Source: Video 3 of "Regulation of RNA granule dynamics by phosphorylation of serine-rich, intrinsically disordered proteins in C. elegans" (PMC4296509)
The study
The authors look for proteins that control P granules, the RNA granules of the C. elegans germline, which have no membrane. They film these granules in live early embryos of different genotypes. meg-3 codes for a serine-rich protein predicted to be largely disordered.

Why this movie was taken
It compares a wild-type embryo (left panel, WT) with an embryo from the meg-3(tm4259) deletion strain, a likely null (right panel, meg-3). GFP::PGL-1 (green) marks P granules; mCherry::H2B (red) is a histone that marks chromosomes. Anterior is left, posterior right. Bright red puncta at the anterior (left) side of the embryos are polar bodies; red puncta above the wild-type embryo are sperm outside the egg shell. Each frame is a maximum intensity projection of 8 planes 1 µm apart, one stack every 8 s, for 17 min 20 s (clock is min:s), played at 80× real time. No scale bar; the paper gives embryo length as 50 µm.

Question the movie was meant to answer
Do the number, size, position and timing of P granules differ between wild-type and meg-3 embryos, and if so, how?

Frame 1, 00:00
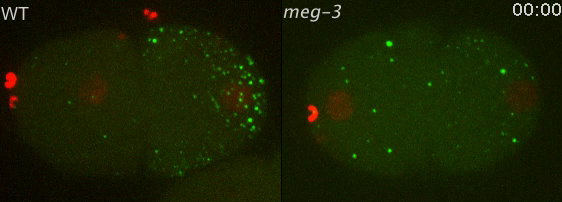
Each panel holds a one-cell C. elegans zygote preparing for an unequal division into a somatic anterior cell, AB, and a germline posterior cell, P1. P granules are condensates of RNA and protein, including PGL-1, that exchange material with the cytoplasm. From other work, sperm entry sets the posterior pole. PAR-1 there restricts MEX-5 activity toward the anterior, so granules dissolve anteriorly and grow posteriorly, while cytoplasmic flow also carries them back. The experiment asks whether this assembly and sorting needs MEG-3, a largely disordered protein.

Both zygotes are polarizing: each has a faint maternal pronucleus in the anterior half, a paternal one near the posterior pole, and a shallow mid-embryo constriction that is probably the pseudocleavage furrow. The wild-type maternal pronucleus lies further from its pole, so that embryo may be slightly ahead, which matters when comparing timing.

The wild-type zygote has already biased its granules: dozens crowd around the paternal pronucleus and posterior cortex, with only a few faint ones in the anterior. Those overlying the pronucleus may simply be projected onto it. The meg-3 zygote has far fewer bright granules, scattered through both halves, and some of its largest are anterior. PGL-1 can therefore still condense there, but whether granules fail to form, to persist or to be sorted needs later frames.

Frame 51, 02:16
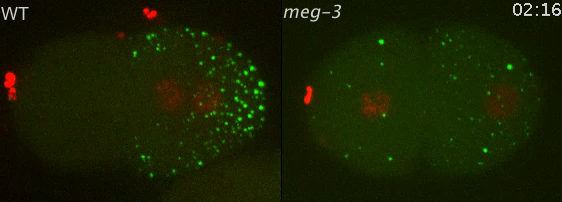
The wild-type zygote is finishing its granule sorting: the last faint anterior granules fade without visibly travelling back, while posterior granules grow brighter and larger. Local dissolution, with growth from soluble material and perhaps fusion, fits better than transport alone. As the paternal pronucleus moves inward, most granules stay near the posterior cortex, so those once overlying it were largely projected there, not attached. The maternal pronucleus speeds toward it, probably pulled by dynein along the paternal asters' microtubules, and the two are in contact by about 02:08 as the furrow relaxes.

The meg-3 zygote runs roughly two minutes behind, its pronuclei still about 27 µm apart, as the wild-type ones were at the start. Even at that matched stage, it retains a bright anterior granule and lacks the dense posterior crowd. Sorting is not absent: several anterior granules dim, one near mid-embryo drifts posteriorly, and small, faint granules become more evident posteriorly. MEG-3 loss therefore seems to weaken posterior assembly and slow anterior disassembly, without abolishing granule polarity.

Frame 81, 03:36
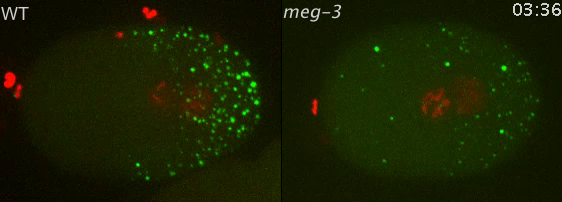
Both zygotes now have their pronuclei side by side, allowing a comparison at the same cell-cycle stage. In the meg-3 zygote, the maternal pronucleus crosses mid-embryo within about a minute and meets the inward-moving paternal one near 03:15, as the pseudocleavage furrow relaxes. Thread-like H2B in the maternal pronuclei of both zygotes indicates chromosomes condensing in prophase. The wild-type pair, in contact since about 02:08, starts edging anteriorly, probably microtubule-driven centration. The meg-3 zygote is thus only about 70–80 s behind at this step, having made up part of its two-minute delay.

That lag does not explain the granule defect. At meeting, wild type had an almost clear anterior and a dense posterior crowd, which it still holds. The meg-3 zygote is assembling granules posteriorly, where detectable ones rise from about 35 to nearly 50, but most are tiny and faint. One bright anterior granule remains although several smaller ones fade, and a granule behind mid-embryo brightens without moving posteriorly. Most of the granule signal is now posterior, so sorting proceeds late and weakly without MEG-3. The brighter look of its cytoplasm is mostly image background, so it does not show that more PGL-1 stays soluble.

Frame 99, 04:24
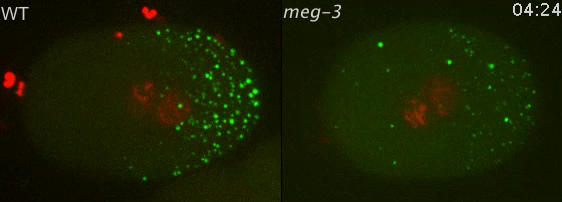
Both zygotes are centring and rotating their paired pronuclei to align the future spindle. In each, the pair moves several micrometres anteriorly and its joining line tilts further from the long axis, probably as dynein pulls on astral microtubules. The lag has little effect on this comparison, as both remain in prophase with thread-like maternal chromosomes.

Wild-type granules mostly stay behind. The paternal pronucleus slides past one bright granule, which shifts only slightly and ends toward its posterior side, so that granule is probably overlying it rather than attached. At the lateral edges of the granule domain, the most anterior granules fade nearly in place, consistent with continued local dissolution.

The meg-3 zygote keeps its brightest anterior granule, and another persists or brightens nearby, while smaller ones dim. Its posterior granules remain small and show no comparable growth. The polar body leaves view by about 04:00, so the imaged depth may have shifted; the dimming of small granules is therefore weak evidence of dissolution.

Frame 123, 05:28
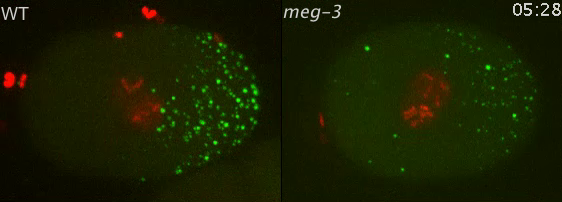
Both zygotes finish bringing their paired pronuclei close to mid-embryo and keep rotating them, so the pronuclei now lie nearly crosswise to the long axis. This probably places the unlabelled centrosomes toward the two poles for spindle alignment. Thread-like H2B is now clear in the paternal as well as the maternal pronuclei, indicating late prophase in both zygotes.

In wild type, a bright granule follows the paternal pronucleus anteriorly by 3–4 µm but lags to its posterior edge, and a neighbour moves similarly. Loose association or drag by surrounding cytoplasm is likely, rather than simple overlap. Farther out, the most anterior lateral granules fade, consistent with continued dissolution.

The meg-3 zygote keeps its brightest anterior granule, which drifts farther anteriorly; at least two other anterior granules persist. Its posterior half holds about 50 detectable granules, roughly half the wild-type number, but most are much dimmer and smaller. MEG-3 loss may therefore limit how far granules grow more than whether they form. The polar body returns to view, so depth changes still complicate judging faint granules.

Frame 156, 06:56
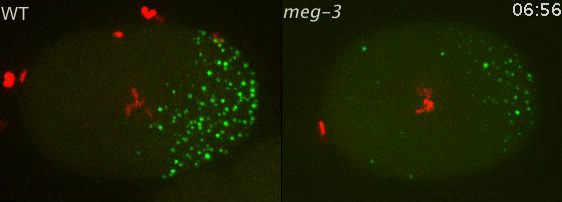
Both zygotes have entered mitosis. The diffuse nuclear H2B disperses as the pronuclear envelopes become permeable, half gone by about 05:52 in wild type and within another 8 s in meg-3, so the earlier lag has closed. The condensed chromosomes then gather in a shared region near mid-embryo, presumably as spindle microtubules capture them. This looks like prometaphase, with no clear metaphase plate yet in either zygote.

Wild type retains its dense posterior granules through this transition. The bright granule beside the paternal pronucleus barely moves while chromosomes withdraw from it, arguing against attachment to chromatin. Small granules at the domain's anterior edge fade.

In meg-3, the brightest anterior granule dims but persists, and others weaken or nearly vanish. Dissolution is probably continuing slowly, although some posterior granules also dim, so bleaching or a focus shift may contribute. Its posterior shows no compensating growth.

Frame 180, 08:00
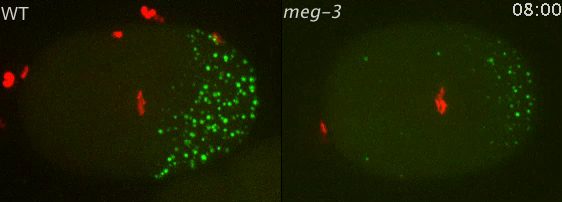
Both zygotes are assembling metaphase plates, probably as spindle microtubules pull the scattered chromosomes into line. Wild-type chromosomes align crosswise to the long axis by about 07:12. The meg-3 chromosomes form joined but irregular clusters then, become compact by about 07:28, and form a still-uneven plate at 08:00, shifted about 2.5 µm posteriorly. Any delay in alignment is only about 16 s, so the two zygotes can now be compared directly in time.

The wild-type granule domain develops a hollow behind the plate. Small granules along the midline fade or retreat, while lateral granules hold their place or move slightly anteriorly. Opposing movements suggest local cytoplasmic flow or exclusion by the growing posterior aster, with some continued dissolution; neither is labelled. The dense posterior population persists.

The meg-3 anterior granules dim further without reaching the posterior. A large posterior granule also becomes dimmer and more irregular, whereas one nearer the pole stays bright, so uniform bleaching alone does not explain the losses, though focus may contribute. Sorting continues, but the posterior accumulation remains weak.

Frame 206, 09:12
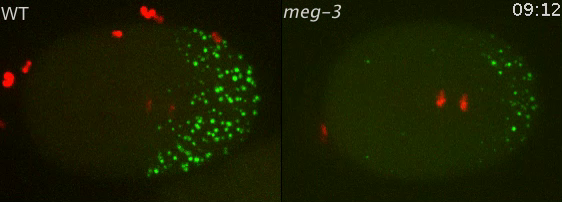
Both zygotes move their spindles off-centre and enter anaphase. The plates shift a little over 2 µm posteriorly between 08:00 and 08:40. Sister chromatids are already separating in both at 08:48 and are about 4.5–5 µm apart by 09:12, so anaphase starts within one 8 s step of the same time in the two embryos. From other work, PAR polarity drives this shift through stronger cortical pulling on posterior astral microtubules. Its presence in meg-3 suggests that the polarity output to the spindle works, and that the granule defect lies downstream or in a separate pathway. Fainter wild-type chromatids probably reflect spindle tilt out of the imaged depth.

Wild type keeps its dense posterior population, while granules along one lateral edge creep 1–2 µm anteriorly, perhaps carried by flow around the spindle. In meg-3, a bright granule slides about 3 µm away from the midline, and the anterior granules weaken but at least two persist. The irregular posterior granule regained a compact, bright form by 08:24, so its earlier dimming was not steady dissolution.

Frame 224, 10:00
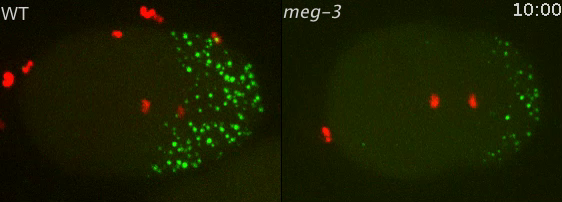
Both zygotes are elongating their anaphase spindles: sister chromatid sets separate steadily from about 5 µm to 7.5–8.5 µm, with meg-3 at least as far along as wild type, so its cell-cycle lag is gone. The wild-type spindle also rocks, its posterior chromatids swinging about 3 µm side to side and reversing within 8–16 s, as expected when cortical dynein pulls on astral microtubules. Meg-3 swings less, although 8 s sampling may miss extremes. Changing chromatid brightness supports wild-type spindle movement in depth.

Wild-type granules shift locally around the rocking spindle without streaming away, and the sparse zone behind the chromatids persists, probably occupied by the posterior aster. The dense population stays confined to the future P1 side before any clear cleavage furrow.

In meg-3, the brightest remaining anterior granule fades nearly in place and is lost by 10:00; another persists faintly. Late clearance, by dissolution or movement out of depth, leaves a sparse posterior population, and some lateral posterior granules also dim.

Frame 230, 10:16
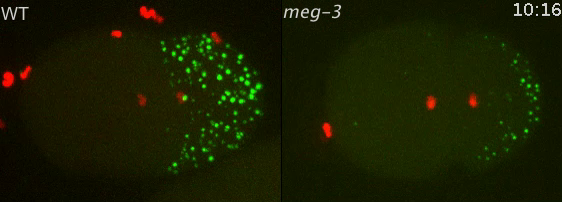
Both zygotes continue anaphase B while the cleavage furrow begins. Paired indentations appear on opposite sides of the meg-3 zygote, just behind mid-embryo. Chromatid separation grows by only about 0.5–1 µm, to roughly 8 µm in wild type and 9 µm in meg-3. The wild-type posterior chromatids swing nearly 3 µm across the cell axis in 16 s; the meg-3 spindle shifts 1–2 µm and returns.

Wild-type granules from the front to the pole first drift the same way across the axis by about 1 µm in 8 s, so the domain advances on one side and retreats on the other. A shared sideways drift suggests the cell contents are starting to turn about the long axis, with spindle rocking and depth changes adding to it. In other C. elegans zygotes, net-rotating cortical flow accompanies cytokinesis (PMC7394549). A bright granule now overlies the posterior chromatids, probably by projection.

In meg-3, a faint anterior granule and the lateral posterior granules also drift the same way as each other, the anterior one by 4–5 µm, so both halves may be turning together. An interior posterior granule disappears from view, leaving small granules mostly along the posterior cortex.

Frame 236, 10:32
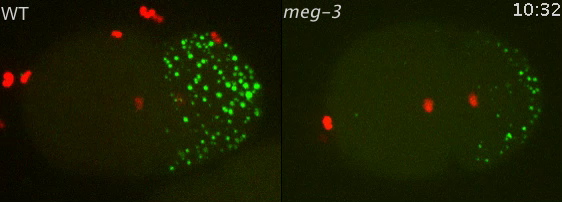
Both zygotes are still in anaphase B as their furrows deepen. Chromatid separation grows by roughly 0.5–1 µm in each. The meg-3 indentations sharpen on both sides, and wild type now shows one on the side where granules lie farthest forward, so cytokinesis is under way. The wild-type posterior chromatid set almost vanishes at 10:24 and reappears faintly at 10:32, so it is probably swinging in and out of the imaged depth.

The bright wild-type granule that overlay this set moves about 4 µm sideways, while the chromatids reappear near their former position. This supports projection over attachment. Granules behind it continue the same one-way drift more slowly and those at the pole barely move, although the spindle itself reverses; a turn of the cell contents fits this better than rocking alone. Near the posterior pole, two bright granules merge into an elongated body, then a larger, rounder one. That suggests liquid-like fusion, though overlap in the projection is possible.

Meg-3 keeps only sparse granules, mostly along the posterior cortex, with a few faint interior ones. Its anterior remnant persists and continues drifting sideways.

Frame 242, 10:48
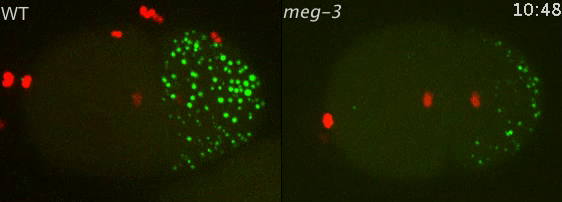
Both zygotes are in late anaphase with furrows visible, and the wild-type cytoplasm keeps turning across the cell axis rather than redistributing its granules along the embryo. Granules at the front of the wild-type domain sweep about 4 µm across the axis, those beside the spindle less, and the largest granules near the posterior pole barely shift. The sweep keeps one direction while the spindle's swings have reversed, so rotation with cytokinetic cortical flow is a likelier driver than rocking alone. A lateral cortical granule also moves about 2.5 µm anteriorly. Granule crowding stays posterior throughout.

Contact does not always lead to fusion here: one nearly touching wild-type pair moves apart, while another becomes an elongated, two-lobed body that has not rounded up, so it may be fusing or merely overlapping. The large body formed near the pole stays round, favouring true fusion there.

The meg-3 spindle lengthens by roughly another 0.5 µm and straightens along the axis. Opposed furrow notches lie just ahead of its posterior granules, which stay small and sparse. The faint anterior remnant persists.

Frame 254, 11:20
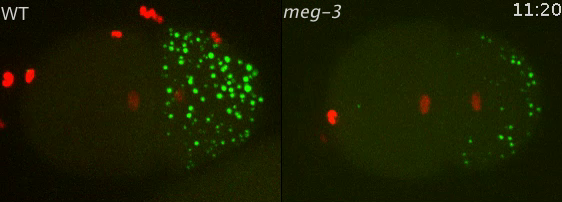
Both zygotes are passing from late anaphase toward telophase as their furrows ingress. The chromatid sets move a little under 1 µm farther apart, and H2B becomes dimmer and broader, probably from early decondensation, although tilt could contribute.

In meg-3, the leading granules along both sides of the posterior cortex slide about 3 µm toward the furrow while the spindle stays nearly aligned, as expected of cytokinetic cortical flow. In wild type, granules on one side move anteriorly while those at the front sweep 3–4 µm across the axis, so its circulation remains asymmetric. Its granule front straightens along the cleavage plane without crossing into the anterior, probably because the ingressing membrane now bounds it.

Two wild-type front granules touch, elongate and look round at 11:20 only, which a single projected view cannot distinguish from overlap. The earlier two-lobed body stays two-lobed, so overlap or stalled fusion is possible. Meg-3 granules remain sparse and small, and its faint anterior remnant persists.

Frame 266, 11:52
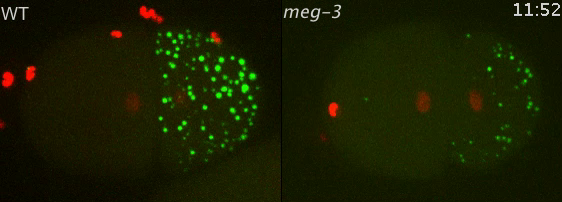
Both zygotes are in telophase and cleavage is well advanced. In wild type, a narrow gap in the cytoplasmic signal now crosses most of the imaged section just ahead of the granules, with an indentation at each end; in meg-3, opposed notches separate a rounded anterior from a smaller posterior cell. The chromatid sets stop separating quickly, gaining about 0.5 µm or less, while H2B becomes rounder and more diffuse as chromatin probably decondenses into the daughter nuclei.

Cortical flow continues: leading meg-3 granules on both sides slide about another 3 µm toward the furrow. Wild-type lateral front granules move 1–1.5 µm anteriorly and line up along the cleavage plane, so AB stays clear.

Wild-type contacts have mixed outcomes. One two-lobed body behind the chromatids rounds up within about 16 s and stays round, as expected of fusing droplets. Another near them separates into distinct granules, and a front pair that looked round at 11:20 resolves into two again, so those contacts were overlap or touch without fusion.

Meg-3 granules remain small and sparse, and its faint anterior remnant drifts about 2 µm without disappearing, so clearance is still incomplete.

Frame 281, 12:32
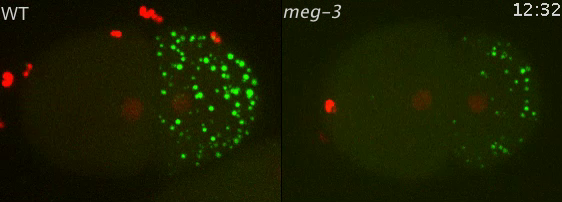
Both zygotes move from telophase into nuclear re-formation: H2B spreads into rounder, fainter areas as chromosomes decondense, and in wild type these enlarge. Separation changes by less than 1 µm, so the segregation forces have largely ended. The cell outlines on either side of the cleavage plane round up, so AB and P1 look largely partitioned, although no membrane is labelled.

The equator-directed flow also slows. The leading lateral meg-3 granules advance only about 1 µm or less, and several dim, while the main posterior cluster stays near the cortex. In wild type, both nuclei shift about 1–1.5 µm sideways and a neighbouring front granule moves the opposite way, so the cytoplasm is still circulating locally. The granule front holds at the cleavage plane.

Beside the wild-type posterior nucleus, two granules touch and become one still slightly lobed body, suggesting slow or incomplete fusion, or projected overlap. One front granule fades, by dissolution or movement out of depth.

The meg-3 anterior remnant dims but stays detectable; having been clear seconds earlier, it may be leaving focus rather than dissolving. Anterior clearance thus remains incomplete, minutes later than in wild type, without a dense posterior population forming.

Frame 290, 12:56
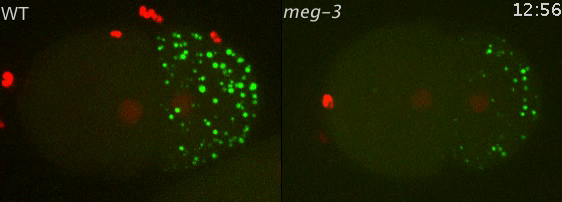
Both zygotes continue re-forming daughter nuclei, and the wild-type nuclei drift slightly apart. In wild type, granules now move the same way across the cell axis, by about 2–2.5 µm beside the posterior nucleus and 1–1.5 µm nearer the pole, while the nuclei shift little. The inner polar body also leaves view. This suggests the cytoplasm or cortex is rolling around the long axis, as reported for other dividing C. elegans zygotes (PMC6803361). The roll runs opposite to the sideways drift seen as furrowing began, so it is a reversal rather than one continuous turn; relaxation after cleavage is a possible cause.

The lobed wild-type body beside the nucleus rounds up within about 8 s and stays round, strengthening liquid-like fusion. A granule pair nearby travels together without merging.

In meg-3, the polar body and anterior remnant both shift sideways by 1–2 µm, but posterior granules show no matching roll. The remnant becomes clearer at 12:40 and is still faintly visible. Several front granules fade, possibly dissolving or leaving focus, and the posterior population stays sparse.

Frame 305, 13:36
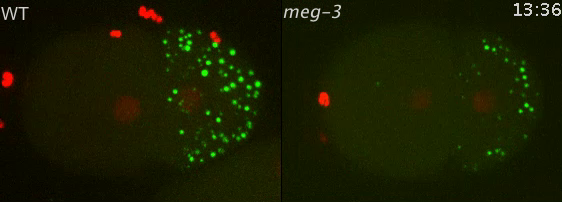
The two daughters, AB and P1, now look separate in both embryos while their nuclei re-form and move apart. H2B spreads into larger, fainter areas, and nuclear separation grows by about 2 µm in wild type and 1 µm in meg-3. Rounded cell outlines meet along a narrow dark line in wild type and at opposed notches in meg-3, although no membrane is labelled.

Wild-type granules near the posterior nucleus travel 3–4 µm across the cell axis, those nearer the lateral edge about 1–2 µm, and those at the pole under 1 µm, all the same way. That gradient strengthens the case for rolling around the long axis. The granule pair beside the nucleus is left anterior to it, so these granules are not firmly attached. The pair stays separate despite its closeness. Fewer granules are now detectable in P1, by loss of small ones or by rolling out of the imaged depth.

Meg-3 posterior granules shift by about 1 µm or less and remain sparse. The anterior remnant moves about 1.5 µm and persists, so a trace of PGL-1 condensate is left in AB, where wild type shows none.

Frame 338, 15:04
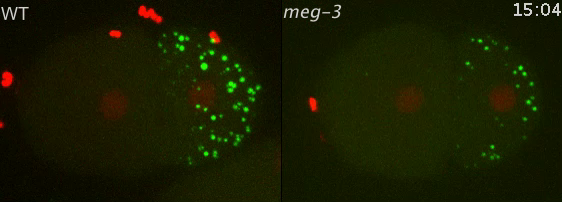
Both embryos are at the two-cell stage: H2B fills rounder nuclei as chromatin decondenses and nuclear import presumably resumes, and the nuclei move about 5 µm further apart in wild type and 7 µm in meg-3. The meg-3 P1 nucleus travels most, about 4.5 µm toward the posterior cortex, probably drawn by its centrosomes.

The wild-type roll stops by about 13:52, and most granules near the pole hold their places. Granules between the nucleus and cleavage plane fade or leave focus, including those left anterior to the nucleus. P1 may already be clearing its own anterior before its next unequal division; the nuclear shift and depth changes could contribute. Near the pole, several granules gather and touch for about a minute without merging, so contact alone does not ensure fusion.

In meg-3, the nucleus approaches the sparse posterior granules without visibly recruiting them. Some faint front granules disappear while a lateral granule and the brighter posterior granules gain signal despite bleaching, so condensation continues on few sites, although focus could add to it. The anterior remnant drifts about 3 µm and dims to a trace on the AB side.

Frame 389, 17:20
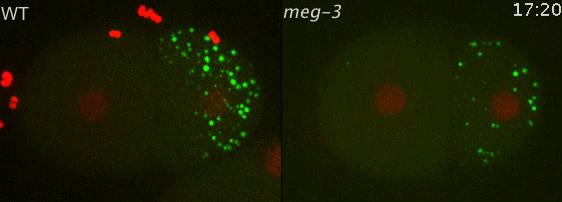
Both embryos are now in early interphase at the two-cell stage: nuclei grow, especially meg-3 AB's, probably by import, and move about 6 µm further apart in wild type and 5 µm in meg-3. Both AB nuclei move about 4 µm anteriorly, but only the wild-type P1 nucleus advances clearly toward its pole.

Wild-type P1 keeps its many large granules. Its front granules fade or retreat along one side but persist on the other, so renewed clearing is only partial. The touching granules near the pole separate, confirming contact without fusion. From about 16:24 small PGL-1 puncta gather over the posterior part of the nucleus, and by 17:20 some form a short string there. This may be early perinuclear attachment, known from later germline blastomeres, but in a projection they could simply lie above or below the nucleus.

Meg-3 P1 ends with far fewer granules, mostly small, and AB's trace survives, drifting 4–5 µm anteriorly. In these two embryos, losing MEG-3 leaves eventual posterior bias largely intact but weakens granule accumulation and delays anterior clearance.

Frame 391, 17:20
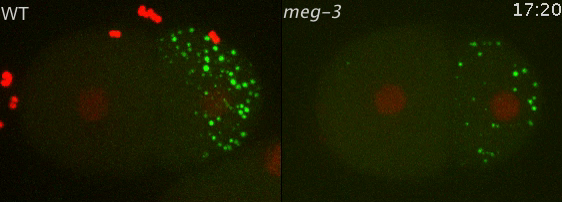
Neither embryo visibly changes, because the clock stays at 17:20 and both cells show the same final time point. Nuclei and granules hold their positions, so this interval says nothing about granule stability, and the faint differences in signal are not biological.

The endpoint contrast stands: wild-type P1 holds dozens of granules, many large, and AB shows none, while meg-3 P1 has far fewer and AB keeps one faint trace. MEG-3 probably promotes granule assembly or stability more than it sets the polarity cue, though this is one embryo per genotype.

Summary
P granules are PGL-1 condensates that exchange material with the cytoplasm; known PAR/MEX-5 polarity favours dissolution anteriorly and growth posteriorly. At 00:00 the wild-type zygote has already concentrated granules posteriorly, and by 02:16 its last faint anterior ones fade largely in place. Its posterior granules enlarge and some appear to fuse. The meg-3 zygote starts about two minutes behind, with few granules in both halves, some of the largest anterior. These mostly fade over about ten minutes, while many small, faint granules appear posteriorly, peaking near 50 around 05:20; later fewer remain, but they brighten.

Both zygotes bring their pronuclei together (02:08 and about 03:15), centre and rotate them, lose their nuclear envelopes together (about 05:52–06:00), shift the spindle posteriorly and begin anaphase by 08:48. The lag has closed by envelope breakdown. Furrows appear from about 10:15, and AB and P1 look partitioned by about 12:30. Cortical flow and a turning of the cell contents, which reverses in wild type after 12:40, displace granules during division without visibly carrying them into AB. At 17:20 wild-type P1 holds dozens of granules and AB none visible; meg-3 P1 holds far fewer, and AB keeps a faint trace.

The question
Yes, they differ. Meg-3 has fewer detectable granules throughout (about 40 against 95 at the start, 25 against 70 at the end); its posterior ones are mostly smaller, although early anterior ones can be large (00:00). Position begins scattered, but about 80% of granule signal is posterior by 03:20, so sorting is delayed rather than abolished. Anterior clearance, nearly complete by 02:16 in wild type, extends to 10:00–17:20, far beyond any cell-cycle lag. The dense posterior population never forms (10:32, 12:32, 17:20).

The movie answers clearly for these two embryos, but only partly for the genotype: one embryo each, starting after polarization began, with projection, focus and bleaching limiting faint granules. Weak assembly, poor stability and slow disassembly cannot be separated.

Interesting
1. At 10:32 about three quarters of meg-3 posterior granules lie within 4 µm of the cell edge, against about a third in wild type, whose granules also fill the interior; the difference is smaller by 12:32. Without MEG-3, condensation may survive mainly near the cortex, or flow may retain granules there. Confidence: moderate for the pattern, low for cause. Test with three-dimensional tracking and cortical-flow inhibition.

2. Some touching wild-type granules round up and stay round (near the pole, 10:16–10:32; behind the chromatids, 11:20–11:36; beside the nucleus, 12:32–12:40), whereas others touch for about a minute and separate (by 17:20). Surface properties may vary; in later work, MEG-3 condensates coat PGL droplets (PMC8238508) and resist coarsening (PMC8758715). Confidence: moderate, because projected overlap remains possible. Test with fast, high-resolution volumes, labelled MEG-3 and meg-3 comparisons.

3. Meg-3 spindles still shift posteriorly (08:00–08:40), and small granules still form posteriorly. MEG-4 is the likely support: MEG-3 and MEG-4 act redundantly to localize PGL granules (PMC8238508), and the MEX-5 gradient is normal without both (PMC5262379). In the paper's companion movie, a meg-3 meg-4 zygote forms no lasting posterior crowd, yet its anterior granules also disappear, so loss of anterior granules may need neither protein. Confidence: moderate, from one embryo per genotype. Test by restoring MEG-3 or MEG-4 alone and measuring granule growth and dissolution rates.

